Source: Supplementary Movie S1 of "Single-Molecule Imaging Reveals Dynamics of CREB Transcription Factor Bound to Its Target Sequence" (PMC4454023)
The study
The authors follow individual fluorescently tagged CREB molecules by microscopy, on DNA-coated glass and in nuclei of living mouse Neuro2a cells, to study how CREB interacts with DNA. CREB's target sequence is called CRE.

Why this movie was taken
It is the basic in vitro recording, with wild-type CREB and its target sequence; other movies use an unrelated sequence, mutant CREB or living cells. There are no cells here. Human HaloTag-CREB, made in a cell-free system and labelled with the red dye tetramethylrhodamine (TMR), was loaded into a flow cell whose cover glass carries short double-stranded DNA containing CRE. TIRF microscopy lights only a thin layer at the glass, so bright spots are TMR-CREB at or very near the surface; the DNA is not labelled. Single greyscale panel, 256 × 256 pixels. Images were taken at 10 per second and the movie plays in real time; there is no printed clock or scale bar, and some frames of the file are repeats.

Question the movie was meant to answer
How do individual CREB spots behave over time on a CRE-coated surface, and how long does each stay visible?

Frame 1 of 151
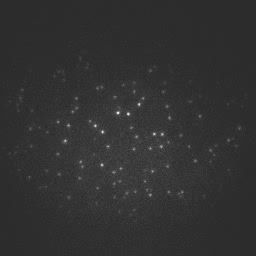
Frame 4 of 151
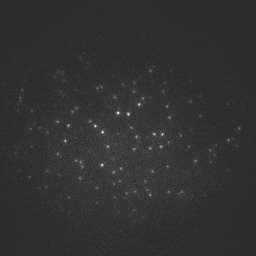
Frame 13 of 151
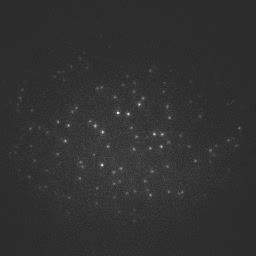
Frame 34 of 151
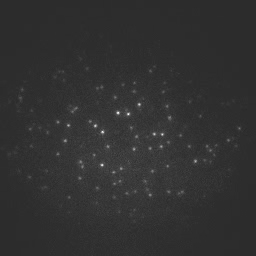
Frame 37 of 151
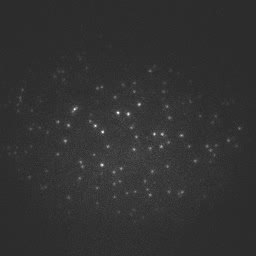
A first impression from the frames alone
Newcomers almost never join the lasting class. Most starting spots last to the end, yet most landings last only one or two exposures. From the earlier counts, about 7 of roughly 80 starting complexes were lost in about 5 s. If all those losses ended visibility at random, 80 x 5 / 7 gives an apparent lifetime near a minute, with release and bleaching combined. About 60 arrivals also ended, while only two newcomers clearly stayed 2 s or more to the end. A single exponential dwell time of a few seconds for all molecules cannot give this. Inference: the lasting class is entered through a rare step (finding a usable CRE, correct seating, or adsorption), or it filled during loading and free CRE is now scarce. Whether entry balances exit is open, because late survivors are censored.

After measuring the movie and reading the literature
Many spots last, but few newcomers do
On CRE-coated glass 79 of 88 starting CREB spots stayed for the whole 5 seconds while 108 of 130 newcomers were gone within 0.2 s, which a mixture of rare long and common brief binding can explain, although one short movie cannot show whether newcomers replace the spots that are lost.

Two limits come first. This is one 5-second movie of wild-type CREB on CRE, with no repeat, and the test that would separate the main explanations, recording for minutes with wash-out or chase, cannot be run.

The observation is real. Of 88 starting spots, 79 remained throughout. Of 130 newcomers elsewhere, 108 were gone within two exposures; five lasted at least 1 s and two at least 2 s. The contrast survives every detection threshold.

A snapshot over-represents long stays, so residents and newcomers may differ without any barrier to late arrivals. One curve with three lifetimes, about 0.12, 0.5 and 80 s, with roughly 4% of landings in the longest class, describes both groups as well as separate curves (p = 0.92). But this is permissive. A shared two-lifetime curve is rejected (p = 0.00014), and newcomers alone do not determine the long lifetime. Newcomers older than 0.5 s still end faster than residents (4 ends in 9.8 s against 5 in 377 s); past 1 s the difference is not significant.

Does entry balance exit? The strong-spot count is flat, 80 to 79, but for spots lasting over 1 s there are only 4 entries and 5 exits, with a ratio anywhere from 0.16 to 3.7. For the longest, 2-3 entries face 4 exits. Balance is compatible and unproven, so a surface filled during loading stays open. I had read the backward-played movie as proof of balance; it is not, because most of what it compares is unchanged by reversal.

The controls show that the residents depend on CRE and an intact bZIP: 2 of 13, 1 of 10 and 4 of 10 survive with kappaB DNA and the two mutants. The four survivors with the dimerisation mutant hint at a minor adsorbed share. Brief landings are equally common in controls, so they do not need CRE. Long newcomers are not clearly rarer on kappaB (4 of 237 against 5 of 130, p = 0.29). That brief events are non-specific contacts is inference.

The paper already reports the two classes, 91.8% and 8.2%, and this reading. It does not split residents from newcomers. Its slow rate predicts that 18-25% of starting spots survive 5 s, far fewer than seen; resident lifetime here is about 49 s (25-113 s). Fig. 1c and the last bar of Fig. 2f also show long stays. GCN4, another bZIP factor, has a 245 s class on naked DNA, but bulk CREB bZIP leaves CRE at 2.44 per s. The long stay is a lead; rebinding, sucrose or field choice could explain it.

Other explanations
1. Surface filled during loading, so newcomers now rarely reach free CRE (about 25%). Not tested: needs dose, wash-out or chase. For: 2-3 long entries against 4 long exits, and the residents-versus-newcomers difference above. Against: flat count within error, and (inference) far more oligos than 80 spots from 40 nM DNA.
2. Adsorption as main source of residents (about 5%). Against: 7 of 33 residents survive across three controls, versus 79 of 88. For a minor share: 4 of 10 survive with the dimerisation mutant.
3. Bleaching or blinking shortens newcomers (about 3%). Against: 8 of 82 strong residents lost, about 3 of 80 half step-downs under the same light.
4. Noise counted as landings (about 2% as whole cause; likely contributes). At the strictest threshold 48 of 59 arrivals still end within two exposures.
5. Rebinding to neighbouring oligos or 50% sucrose lengthens stays: untested; compatible with any of these.

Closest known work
Nearest: PMC4454023 (source, opened): same two classes, controls and assignment; what is left is the resident/newcomer split and the mismatch in resident lifetime.
PMC13561865 (opened): GCN4, another bZIP, single molecules on naked DNA; three classes, stable one 245 s. Same kind of kinetics; different protein and longer DNA.
PMC11514473 (opened): CREB bZIP on full-palindrome CRE in bulk, koff 2.44 per s. Truncated protein, other DNA and buffer; lifetime about 0.4 s, which speaks against a simple 50 s CREB-CRE bond.
PMC13069688 (opened): LacI, probability of binding an operator once reached; different protein, no resident/newcomer analysis.
PMC4402528 (abstract only): LacI recognition probability.

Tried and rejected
Two first tracking passes over-counted (over 1,100 arrivals; re-counted flickering residents) and were replaced by fixed-site traces. I withdrew time reversal as proof of balance: survivors and complete brief events are the same backwards by construction, and the informative entries and exits are too few. I also withdrew the two-component stationary fit (rejected). Long newcomers (10 or more exposures) are not clearly more common than on kappaB: 5 of 130 versus 4 of 237, p = 0.29; versus mutants 1 of 222 (p = 0.03) and 0 of 152 (p = 0.02); pooled 5 of 611 (p = 0.018, uncorrected). Newcomers near residents were excluded; allowing them back did not change long entries. Drift, saturation and repeated frames do not explain the pattern.

